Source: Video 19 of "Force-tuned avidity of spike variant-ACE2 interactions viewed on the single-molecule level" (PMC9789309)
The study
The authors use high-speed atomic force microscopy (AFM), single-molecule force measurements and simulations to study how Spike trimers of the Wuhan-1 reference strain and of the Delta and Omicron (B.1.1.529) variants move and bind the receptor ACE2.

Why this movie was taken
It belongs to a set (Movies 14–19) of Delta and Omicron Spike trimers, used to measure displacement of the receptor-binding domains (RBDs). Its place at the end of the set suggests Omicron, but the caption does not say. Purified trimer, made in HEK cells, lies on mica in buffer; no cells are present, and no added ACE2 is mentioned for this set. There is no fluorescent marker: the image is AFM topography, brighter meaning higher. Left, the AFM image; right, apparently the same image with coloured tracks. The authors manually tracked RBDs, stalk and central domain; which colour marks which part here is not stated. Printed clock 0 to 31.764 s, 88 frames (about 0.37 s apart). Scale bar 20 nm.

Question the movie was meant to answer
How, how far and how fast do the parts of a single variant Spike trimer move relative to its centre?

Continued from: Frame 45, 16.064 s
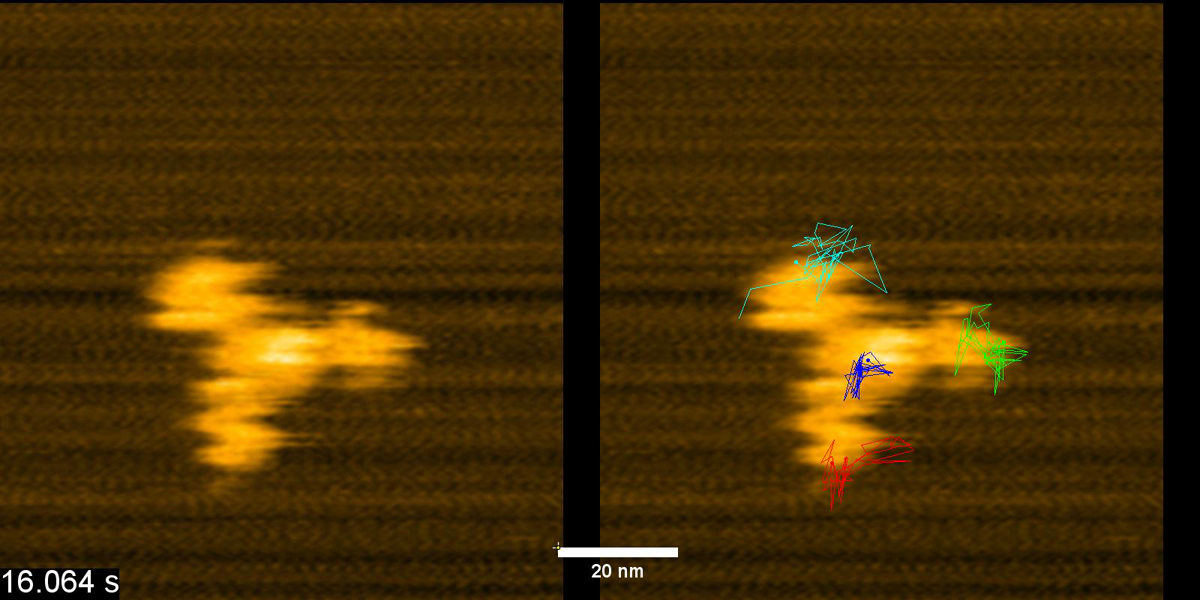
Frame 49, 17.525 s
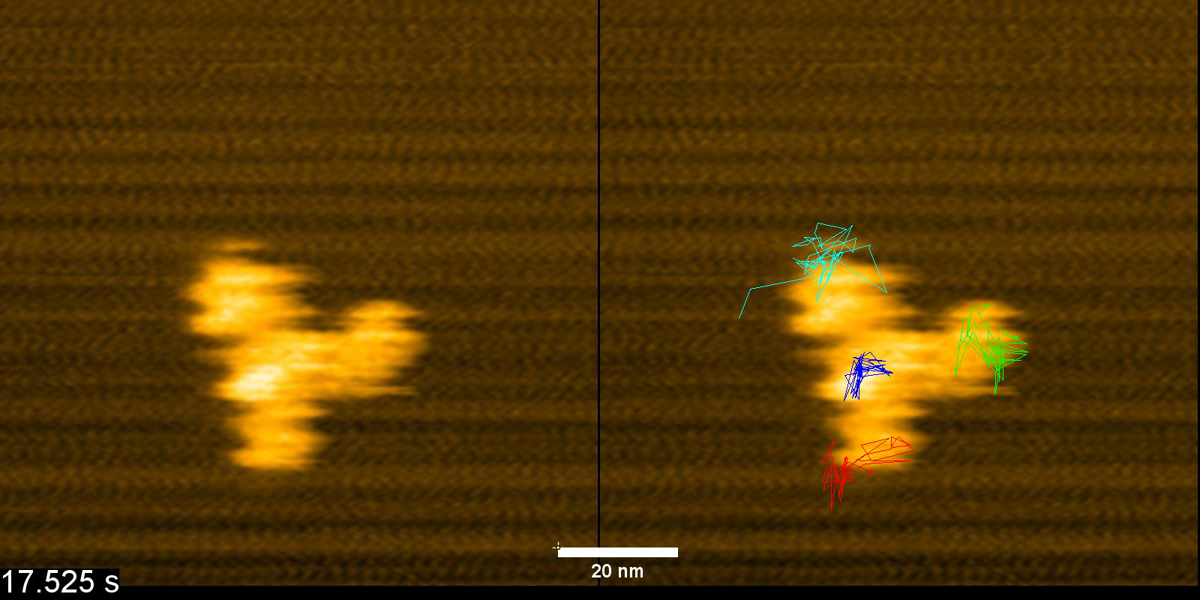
The trimer's pivoted lobe bends back toward the mobile lobe, partly recovering its earlier lean, as expected for a hinge that revisits preferred positions. Its end first looks forked, with a short prong facing the mobile lobe. The arm then tapers and curves that way by 17.16 s, and finishes shorter and broader with a rounded knob. Its mark turns only about 6° and stays roughly 22–25 nm out, so this is mostly the end bending or folding, probably part of an S1 region, rather than a whole-lobe swing.

The highest ridge moves from this arm's base to the core's opposite side, perhaps because the arm settled lower or the core tilted. The mobile lobe loses about half its outward lean, with the gap still open. The narrow lobe pinches and then becomes compact again.

At 16.43 s the tracked panel shows a different scan, so its marks cannot be used there.

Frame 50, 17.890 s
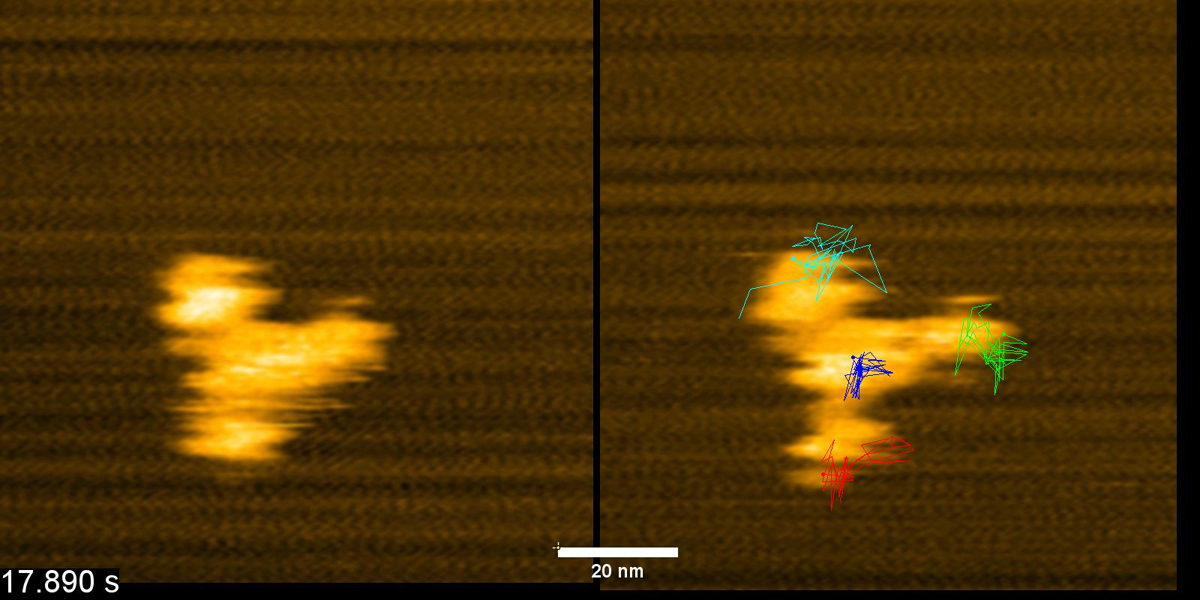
The trimer's pivoted lobe keeps its reach but loses most of the knob facing the mobile lobe within 0.37 s. Its upper edge drops by about 3 nm relative to the mobile lobe, leaving a detached streak where the knob stood. A flexible end, probably of an S1 region, folding or flickering faster than the scan would explain this better than a swing of the whole lobe, although the tip may also have swept it aside.

The highest relief now includes the mobile lobe and spreads from the core toward the pivoted arm, so these parts may have tilted out of the plane. The narrow lobe shifts about 2 nm away from the pivoted lobe's side, while its junction with the core breaks into streaks, suggesting a loosely held or tip-disturbed link.

The whole trimer shifts about 5 nm while its field border moves only about 1 nm, so sliding or drift probably contributes. The tracked panel again shows a different scan, so I have not used its marks.

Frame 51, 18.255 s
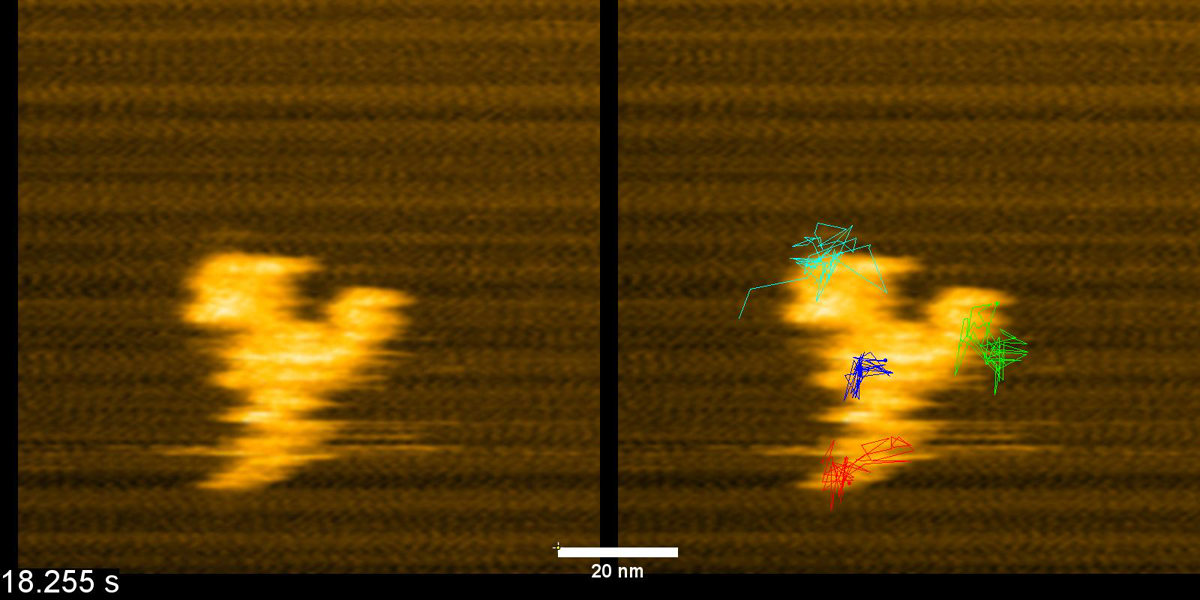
The pivoted lobe raises its end toward the mobile lobe again, so the knob lost one scan ago is back within 0.37 s. Its upper edge moves roughly 4 nm closer to the level of the mobile lobe's top, and a clear notch reopens between them while the arm's base stays joined to the core. This rapid loss and return favours a flexible end, probably part of an S1 region, flickering between bent and straighter positions. It also makes lasting displacement by the tip less likely, although brief tip contact could still contribute.

The mobile lobe gains a ledge at its top, extending about 3–4 nm toward the pivoted lobe, without visible contact. The narrow lobe changes from a compact block to a tapered, slanted one reaching about 5 nm further. That would suit a flexible segment unfolding, but long streaks crossing it show that it is poorly held or disturbed by the tip, so its length is uncertain. About 4 nm of the trimer's overall shift is image realignment.

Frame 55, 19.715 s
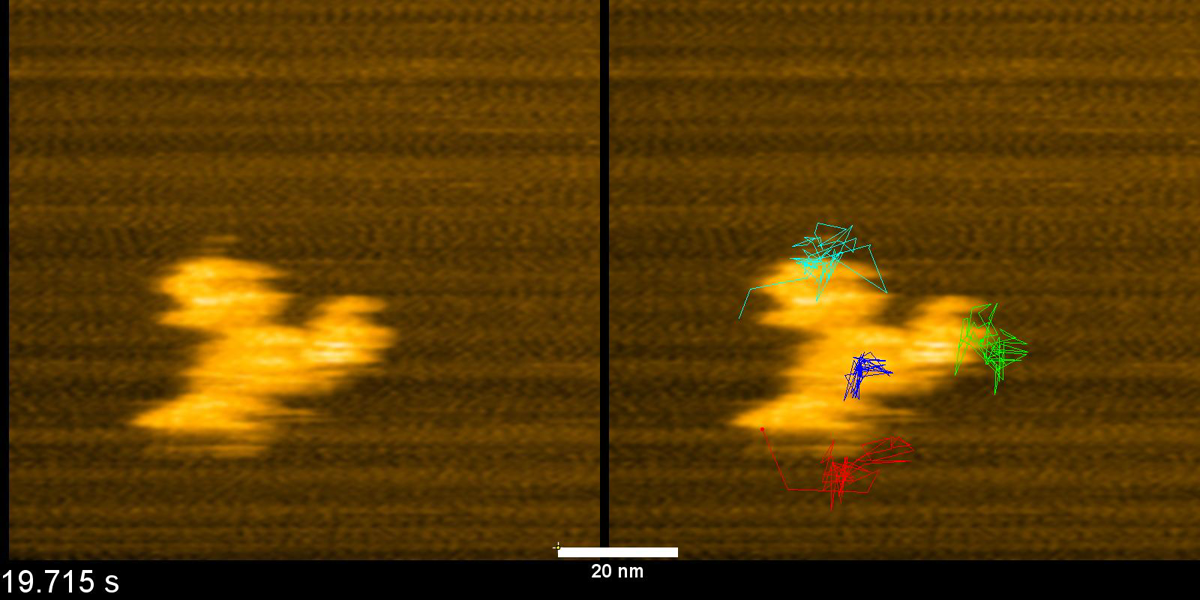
The trimer's narrow lobe now makes its largest swing so far, a hinge-like turn about the core toward the mobile lobe's side. It first stands nearly straight out as a compact block, then breaks into offset pieces at 18.99 s, as though it moved during the scan. It re-forms at 19.35 s as a clean rod on a thin neck, leaning over, and one scan later lies folded further round. Its mark turns roughly 50–60° in these last two steps, and its reach falls from about 24 to 20 nm. The lobe's bulk turns too, so this is real motion.

The third RBD-bearing S1 arm swinging on its hinge would fit: arc-like movements of all three RBDs are seen in comparable AFM recordings, where Wuhan-1 arms turned about 20° per 0.16 s (PMC13528683). A flat-lying stalk is not excluded, since cryo-tomography of virions shows flexible stalk hinges (PMC7665311). The tip may have helped, since the folded lobe spreads along the fast-scan direction.

The pivoted lobe largely holds, its knob thinning to a small projection. The mobile lobe's top ledge comes and goes, and its junction with the core narrows, again suggesting a flexible neck.

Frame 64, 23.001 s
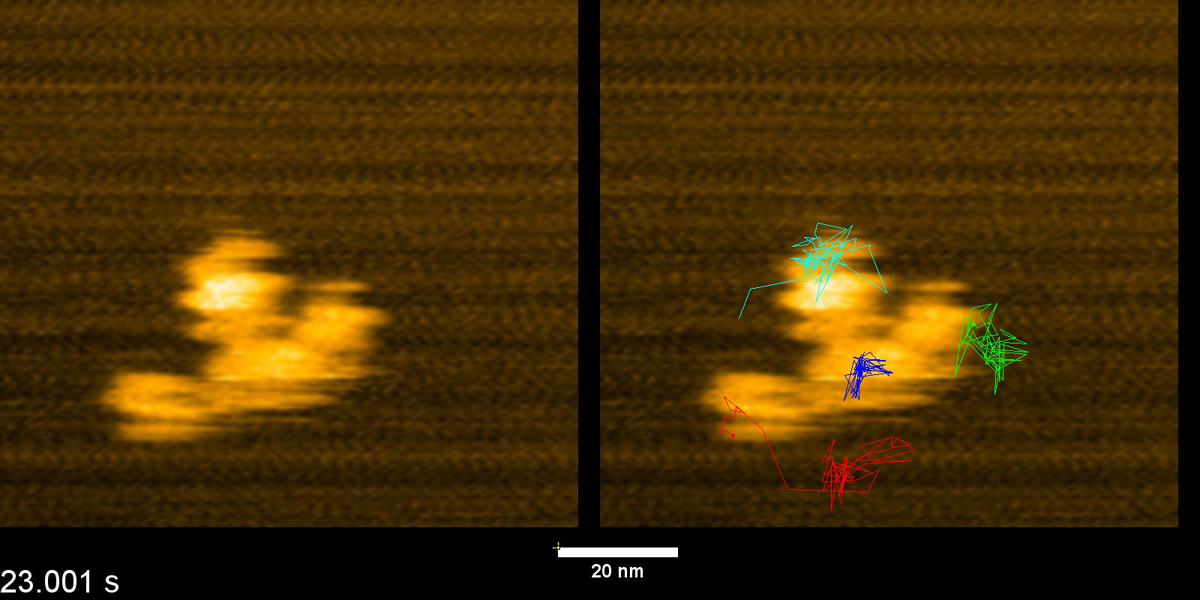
The trimer keeps its rearranged shape for about 3 s, so the narrow lobe's swing looks like a move into a lasting position rather than a brief excursion. The lobe turns another 10–20° or so by 20.45 s, then mostly wavers by amounts close to marking error, with its reach recovering to about 22–24 nm. Its end fills out and hooks toward the mobile lobe around 20.8–21.2 s, then becomes a rounded knob on a low, streaky link. A compact knob on a thin link suits an RBD-bearing S1 arm, perhaps held by new mica contacts, though a bent stalk is not excluded.

The mobile lobe leans toward the pivoted lobe early on, then straightens, and its neck thins and refills. By 22.3 s it carries the highest relief, which earlier lay over the core and pivoted arm, and it keeps this while narrowing through 23.0 s. The lobe may have tilted up off the mica on its hinge, but height alone cannot show an RBD "up" transition. The pivoted lobe largely holds its lean, and nothing dissociates.

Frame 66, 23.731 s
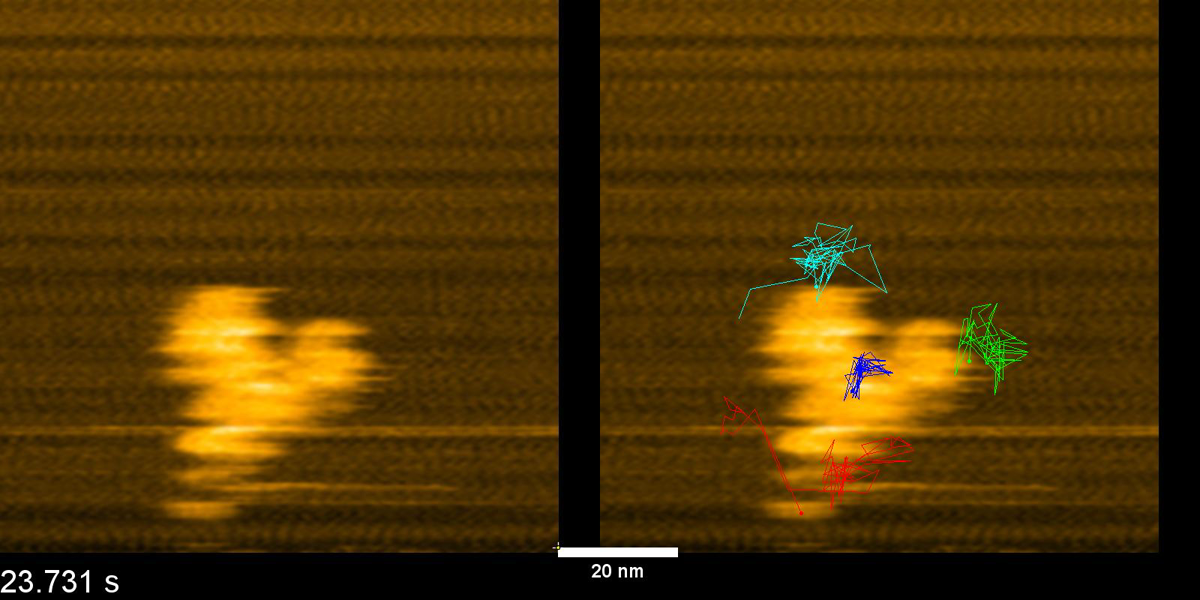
The trimer's narrow lobe swings back away from the mobile lobe's side, so the position I called lasting was only a reversible state held for about 4 s. At 23.37 s the lobe still lies folded but looks thinner and streakier, perhaps already loosening. One scan later its mark has turned roughly 45° around the centre, with reach still near 22 nm, while its scattered bulk has turned about 25–35° and has largely left its former place. A flexible S1 arm rotating at its hinge, possibly after letting go of the mica, would fit, though a stalk remains possible. The lobe now appears as a block, faint fragments and a separate end piece, suggesting movement during the scan rather than cleavage. A disturbance across the whole scan line lies right at its junction with the core, so the tip may have helped free it.

The mobile lobe loses its standout height as its neck refills, consistent with tilting back down. The pivoted lobe largely holds, its small projection rounding into a knob across an open notch.

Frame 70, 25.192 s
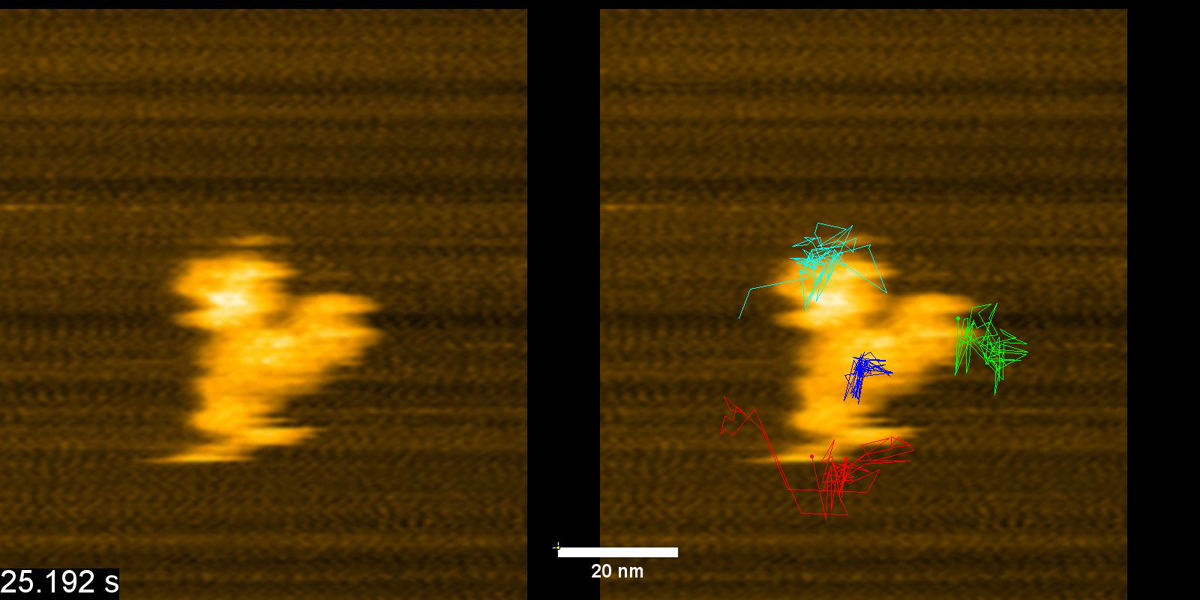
The trimer's narrow lobe settles into its straightened position, which supports a reversible hinge swing and not breakage at 23.7 s. Its scattered pieces have rejoined by 24.1 s as one continuous column running from the core, still pointing away from the mobile lobe through 24.8 s. A flexible S1 arm reseating on the mica would fit, though a stalk is not excluded. By 25.2 s its solid part shortens and its end breaks into thin streaks to either side, so it is probably moving again as the tip crosses, perhaps disturbed by it.

The mobile lobe regains the highest relief by 24.1 s, so the "tilting back down" I suggested was at most very brief and may have been scan disturbance. In the last scan its bulk extends roughly 3–4 nm further beyond the pivoted lobe's level, and its neck narrows, as expected for an S1 hinge stretching or tilting. The pivoted lobe largely keeps its lean.

At 24.1 s the tracked panel shows a different scan, so I have not used its marks.

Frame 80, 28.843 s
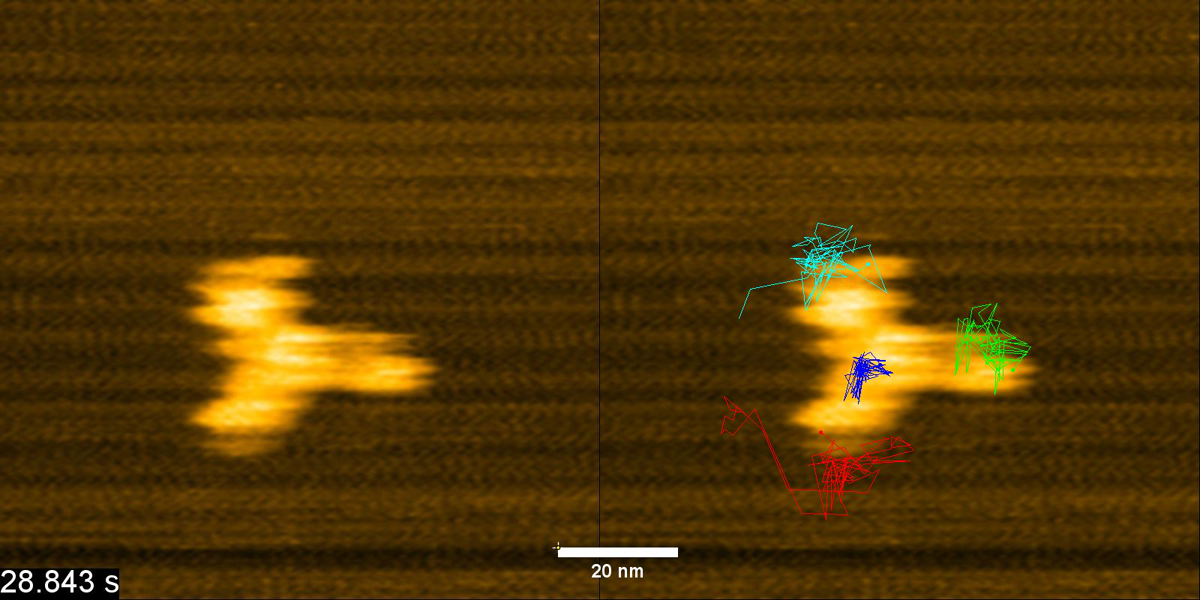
The trimer's pivoted lobe abandons its lean toward the mobile lobe again, after keeping it for most of the last 10 s. It first lengthens while still bent, its mark going from about 17 to 24 nm out by 27.75 s, with the knob across an open notch. One scan later it stands straight out from the core, and by 28.8 s it has turned about 25–30° in all without reaching further. Since it also released near 13.5 s, an S1 hinge with two or more preferred positions, long dwells and fast switches fits well, though repeated release from mica contacts would look similar. The molecule also shifts about 5 nm within its field in the last scan, as loosened contacts might allow, although drift could do the same. The arm's ragged upper edge suggests it is still moving under the tip.

The narrow lobe keeps fluctuating: it is a stump with faint detached pieces beyond it around 26.3–26.7 s, its end forks at 27.0 s, then it re-forms as a column with detached streaks. It shortens in the same scan as the swing and finally leans partway toward its earlier folded side. One coincidence does not show coupling through the core, and the fork is probably a flexible end caught in two positions.

The mobile lobe holds, still carrying high relief.

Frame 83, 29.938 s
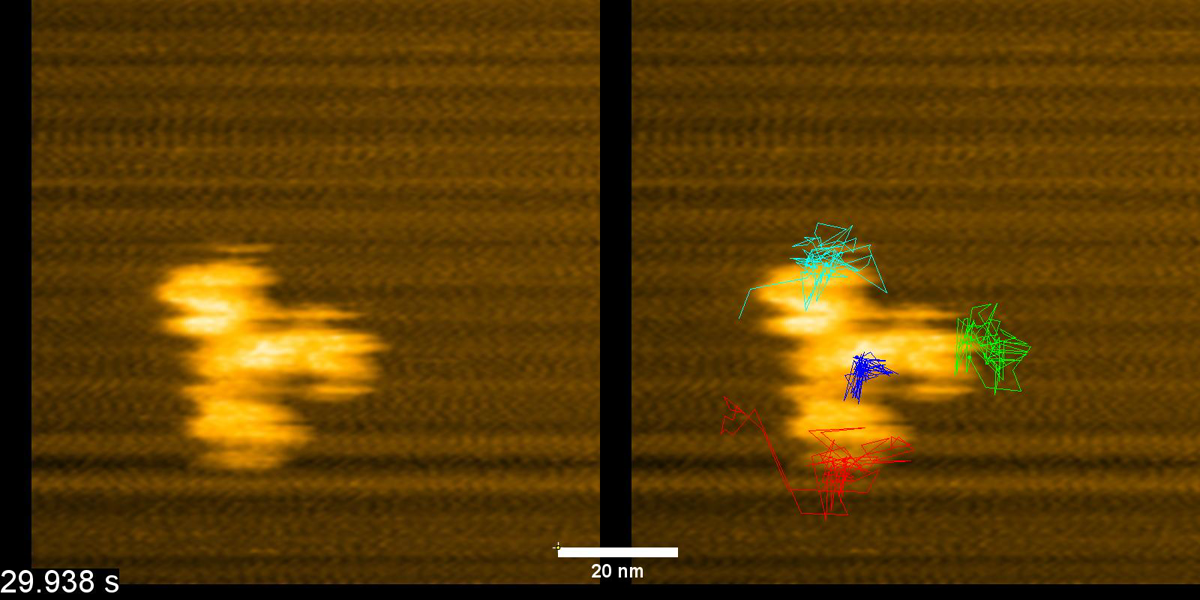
The trimer's narrow lobe folds up and springs back out, while the pivoted lobe begins to reverse its latest swing, so flexible parts keep revisiting earlier positions. By 29.2 s the narrow lobe is a streaky stump, and it is still short at 29.6 s, about 13 nm from the core's high point instead of 19 nm. It then re-extends to about 19 nm as a block on a waist, having turned back roughly 20–30° from its lean toward the mobile lobe's side. Thermal bending of an S1 arm would fit, with a stalk not excluded, but a scan-line disturbance crosses the stump, so the tip may have contributed.

The pivoted lobe points furthest from the mobile lobe at 29.2 s, a cleft partly separating it from the core. It then shortens and broadens, its end rising about 15°, with a thin strand left behind. An S1 hinge caught between positions would explain this. The mobile lobe largely holds.

The molecule also moves about 10 nm relative to its field border, so it probably slid or drifted.

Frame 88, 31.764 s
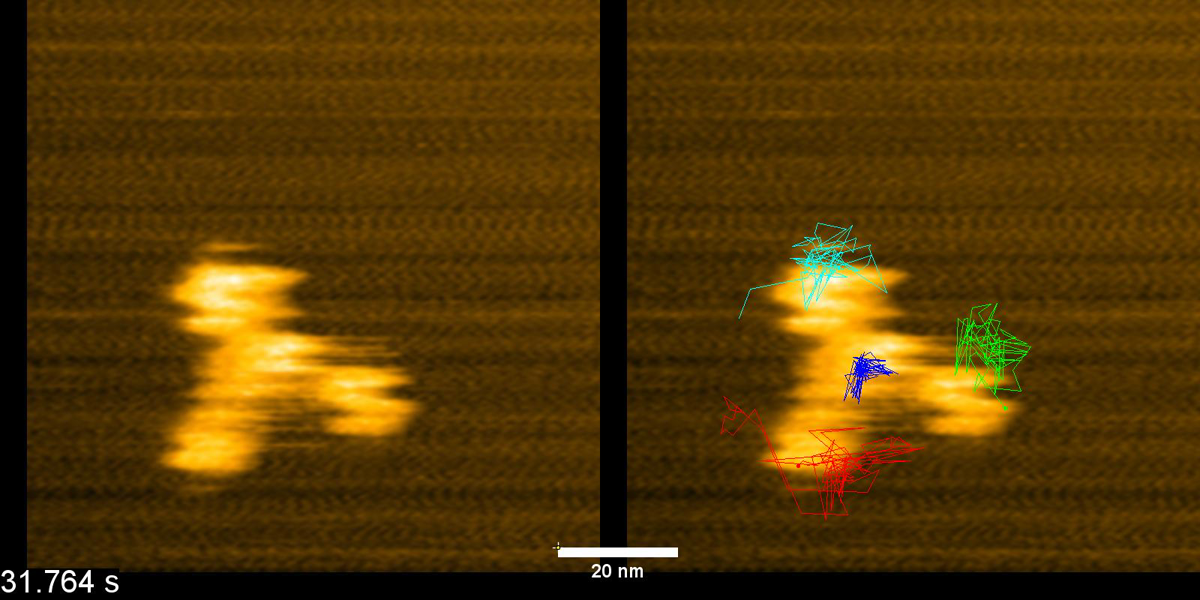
The trimer ends still splayed and mobile, with the pivoted lobe bending further from the mobile lobe. The reversal I saw beginning at 29.9 s did not continue. This lobe hooks toward the narrow lobe's side at 31.0 s, straightens within one scan, then bends again by 31.76 s. Its knob is now about 23–25 nm from the centre on a thin, streaky link. A flexible S1 hinge would fit, though tip disturbance may thin the link.

The narrow lobe breaks into streaks, then re-forms at 30.7 s as a rod whose bulk leans roughly 35–45° further toward its former folded side. It partly straightens in one scan and leans about 10–15° again by the end. The pivoted lobe's bends accompany both straighter and leaning positions, so coupling is not evident. The mobile lobe mostly holds.

Over 32 s, whole lobes repeatedly turned tens of degrees, often within one scan, without lasting dissociation. That suggests reversible hinge motion, but cannot establish RBD "up/down" switching or ACE2 binding.

